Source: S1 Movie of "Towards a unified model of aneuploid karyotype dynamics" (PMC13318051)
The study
The authors use diploid budding yeast to measure how often single chromosomes are lost and regained, what this costs in growth, and how chromosomes missegregate.

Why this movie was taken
It shows the glucose condition of a live-imaging experiment. One copy of chromosome 4 carries a GAL1 promoter beside its centromere (URA3-GAL1p-CEN4); galactose switches the promoter on and disrupts the centromere, while glucose keeps it off. A tetO array beside this centromere is bound by TetR-GFP, so a spot marks that locus. Tub1-mRuby2 (alpha-tubulin) marks microtubules. The three side-by-side panels appear to be one field: tubulin (white, left), TetR-GFP (cyan, middle) and merge (right); they are unlabelled, so this assignment is inferred. The methods describe maximum projections of spinning-disk confocal z-series (0.5 µm steps) taken every 3 min; the file has 5 frames, with no printed clock or scale bar. Cell outlines are not shown.

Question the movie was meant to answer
In glucose, where is the tagged chromosome 4 locus relative to the microtubules over time, and does its position or number of spots change?

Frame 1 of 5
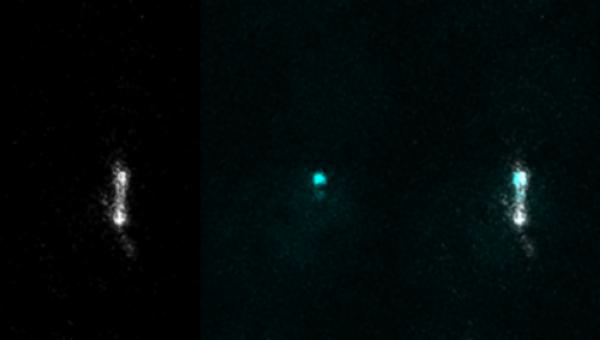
This diploid budding yeast cell has built a bipolar spindle inside its nucleus, which in yeast stays enclosed throughout mitosis. Microtubules grow from two spindle pole bodies. In yeast generally, each centromere's kinetochore holds about one microtubule, while overlapping microtubules from opposite poles keep the poles apart. Cohesin holds sister chromatids together under tension until anaphase, when each sister moves to its own pole. TetR-GFP reports one locus beside the centromere of a single chromosome 4 homolog. In glucose GAL1p is off, so this centromere should work; the movie tests whether its sisters separate properly.

Tub1-mRuby2 is concentrated toward both ends of a short rod with a dimmer middle, as expected when kinetochore microtubules cluster near each pole. Diffuse TetR-GFP, probably unbound protein, is strongest around the spindle and fainter in two touching bodies. These are probably a mother, which holds the nucleus, and a smaller bud, with the spindle already pointing through the neck. A faint tubulin extension beyond the mother-side pole is probably an astral microtubule.

The tagged locus lies at the pole nearest the neck, consistent with attachment, though overlap in a projection cannot prove it. A second TetR-GFP signal just inward of it is at most about a quarter as bright, too faint to be a whole sister carrying the same array. Both sisters are therefore probably in the bright spot, and the cell is probably before anaphase.

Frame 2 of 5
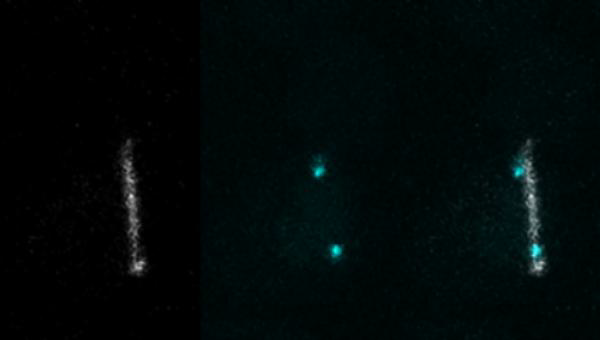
The cell has entered anaphase: the sisters of the tagged chromosome 4 have separated, and the spindle has more than doubled in length over about 3 min. One TetR-GFP spot has become two of similar brightness, now in opposite halves of the spindle. The earlier single spot was at least about 1.4 times as bright as either, as expected if it held both sisters. This supports the pre-anaphase reading and suggests that both centromeres held microtubules from opposite poles, as expected with GAL1p off.

In yeast generally, separase cuts cohesin at this step, then kinesin-5 motors slide overlapping microtubules apart while the midzone bundle grows. Tub1-mRuby2 fits this: the two polar concentrations have given way to a long, more even bundle, still brightest at the mother-side pole, probably because kinetochore microtubules have shortened.

The diffuse nuclear TetR-GFP still lies almost wholly in the mother. Tubulin drops by about half where the bundle leaves this nucleus toward the bud, so the tapered tip beyond is probably an astral microtubule passing the neck and the pole probably lies further back. Both loci sit inward of the visible tubulin ends, the neck-side one slightly beside the bundle. That spot has a faint companion on its bud side, at a strength like the weak signal seen earlier, so these faint signals are probably blur or movement during the z-series.

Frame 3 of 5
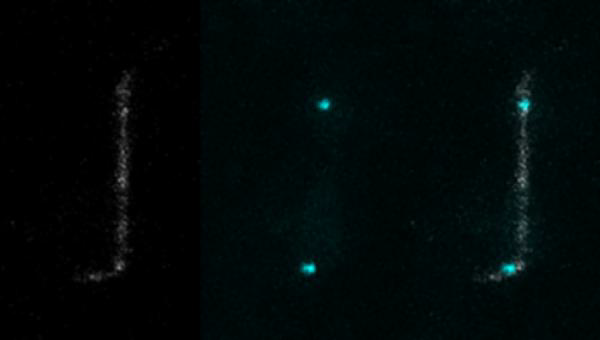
The nucleus has pushed through the neck, carrying one chromosome 4 sister into the bud while the other stays in the mother. Diffuse TetR-GFP now forms a larger lobe in the mother and a smaller one in the bud, with a narrow waist between them, and each lobe holds one bright locus. The distance between the loci has roughly doubled again in about 3 min, and neither sister lags, consistent with a working centromere in glucose.

Spindle elongation accounts for most of this. Tub1-mRuby2 spans roughly one and a half times its earlier length, while the bud-side locus keeps about the same distance from its visible tubulin tip; only the mother-side locus has drawn level with its tubulin end. In budding yeast, pole separation does most of the segregating and movement toward the poles adds little (PMC5192431). The bundle is thinner and dimmer, with no clear loss in its middle, as expected when fewer microtubules span a longer distance and keep their overlap, although bleaching may add to the dimming.

At the mother-side end, tubulin turns sharply sideways. This segment runs beyond the nuclear TetR-GFP, so it is probably an astral microtubule near the cell cortex, with the pole at the bend and the locus just beside it. Tubulin also continues past the bud-side lobe, so that pole too probably lies inward of the visible tip.

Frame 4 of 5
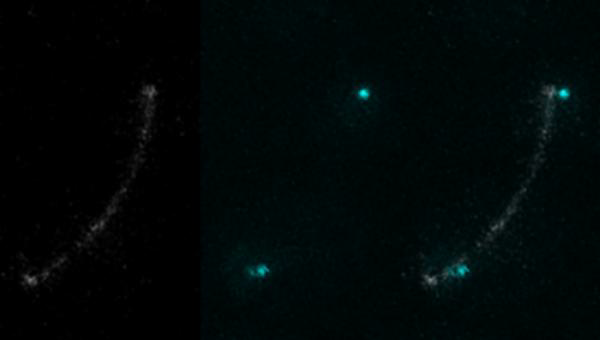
The cell is still in late anaphase, and its spindle has swung about 25 degrees, pivoting near the neck. The mother-side pole has moved far in the direction its sideways tubulin pointed, taking its nuclear lobe along, while the bud-side pole has moved less and the opposite way. The spindle is bowed into an arc between them. In budding yeast, cortical dynein can pull on astral microtubules this way, which would probably move the poles and bend the spindle; rotation of the whole cell pair cannot be excluded. The earlier sideways segment ran outside the nuclear TetR-GFP, so it was more likely astral than the spindle's own bent end.

The chromosome 4 sisters are about a quarter farther apart, after two intervals of rough doubling, but this does not show that the spindle itself has slowed. Along its arc it has probably gained about as much length as in the previous interval, with some uncertainty over where the earlier poles lay. The mother-side sister now trails inward of its pole, while the bud-side sister lies close beside its own.

Tub1-mRuby2 forms bright foci at both ends, probably the spindle poles, joined by a thin, nearly continuous bundle, so the spindle has not clearly disassembled. The mother-side TetR-GFP spot is smeared toward its pole, more likely motion during the z-series than an extra copy. The two nuclear lobes are well apart, and segregation remains one locus in each.

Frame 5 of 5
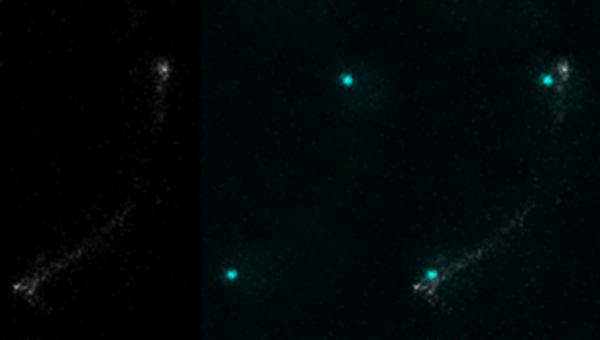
The spindle is probably disassembling, the step that ends anaphase. Tub1-mRuby2 no longer forms a continuous bundle: two unequal arms taper inward from the poles, the longer one from the mother-side pole, and the gap between them falls to background. The total tubulin signal has hardly changed and the bud-side pole has brightened, so general dimming does not explain the gap, though a few remaining microtubules could be too faint to detect. In budding yeast, mitotic exit leads to degradation of spindle crosslinkers such as Ase1, and kinesin-8 Kip3 promotes microtubule depolymerisation (PMC4957831). The poles are still about 15% farther apart, so the break probably came late in the interval, or astral pulling continued. Tubulin fans out at the mother-side pole, probably including astral microtubules.

Diffuse TetR-GFP marks two compact lobes, probably the daughter nuclei, with one chromosome 4 locus in each. The mother-side locus now lies closer to its pole, and its TetR-GFP spot is compact again, supporting the earlier motion reading. The bud-side locus has switched sides of its pole but stayed near it. In glucose, one locus thus became two, one per pole, consistent with a working centromere; cytokinesis is not visible.

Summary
In budding yeast, kinetochores attach sister chromatids to microtubules from opposite spindle poles. After cohesin is cut, the spindle separates them within the closed nucleus. Times below assume 3 min per frame. At 0 min this cell has a short bipolar spindle in a nucleus that faint diffuse TetR-GFP places in the mother. The tagged chromosome 4 locus is at the neck-side pole, probably before anaphase. By 3 min the spindle has more than doubled in length and the locus has become two TetR-GFP spots, most likely sisters. By 6 min their separation has doubled again as the nucleus stretches through the neck, taking one sister into the bud. Most of this comes from spindle elongation; the frames give little evidence that kinetochore microtubules shorten further. By 9 min the sisters separate more slowly, but the spindle is still lengthening. It swings about 25 degrees and bows, probably pulled by astral microtubules, leaving the nuclear lobes well apart. By 12 min tubulin is almost absent between two polar arms, so the spindle is probably disassembling. The loci remain one per pole.

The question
The movie answers this clearly for this cell, but only partly for glucose in general. The locus lies on the spindle near one pole in frame 1, then appears as two spots in opposite halves in frame 2. The spots stay at opposite ends through frames 3–5, one in the mother and one in the bud, close to the poles by the end. Their number changes from one to two, and neither lags nor joins the other. Weak companion signals in frames 1 and 2 and the smear in frame 4 do not persist as extra spots. This is the pattern expected from a working centromere with GAL1p off. In two of the paper's galactose movies, by contrast, the two spots stay close together while the spindle elongates past them, never more than about a fifth as far apart as the sisters here. One cell gives no error rate, and the movie does not reach visible cytokinesis.

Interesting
1. In frame 1 the tagged locus sits at one pole. The weak signal inward of it is too faint to be a whole sister, and a similar one appears beside a separated sister in frame 2, so blur or motion is likely. Both sisters could be attached to that pole before correction, or attached to both poles but not yet visibly split. Either is a guess, since they separate by frame 2. Imaging every 10 s with a labelled pole and kinetochore would distinguish them.

2. In frames 3–4 both poles swing in opposite directions about the neck, the mother-side pole most, toward its sideways tubulin. Dynein pulling along the cortex could cause this, or the long spindle could be bending against the cell's boundary, or the cell pair could have turned. Confidence is high for the movement and low for the cause. Deleting *DYN1* while marking the cell outline would test it.

3. In frame 5 the mother-side tubulin arm reaches about halfway across and the bud-side arm is much shorter. The halves may depolymerise unequally, one may be too dim to detect, or the contracting cytokinetic ring may have severed the spindle, as happens in cells lacking kinesin-8 Kip3 (PMC4957831). Confidence is low. Marking midzone Ase1, the ring and the old pole in many cells, with and without Kip3, would test it.

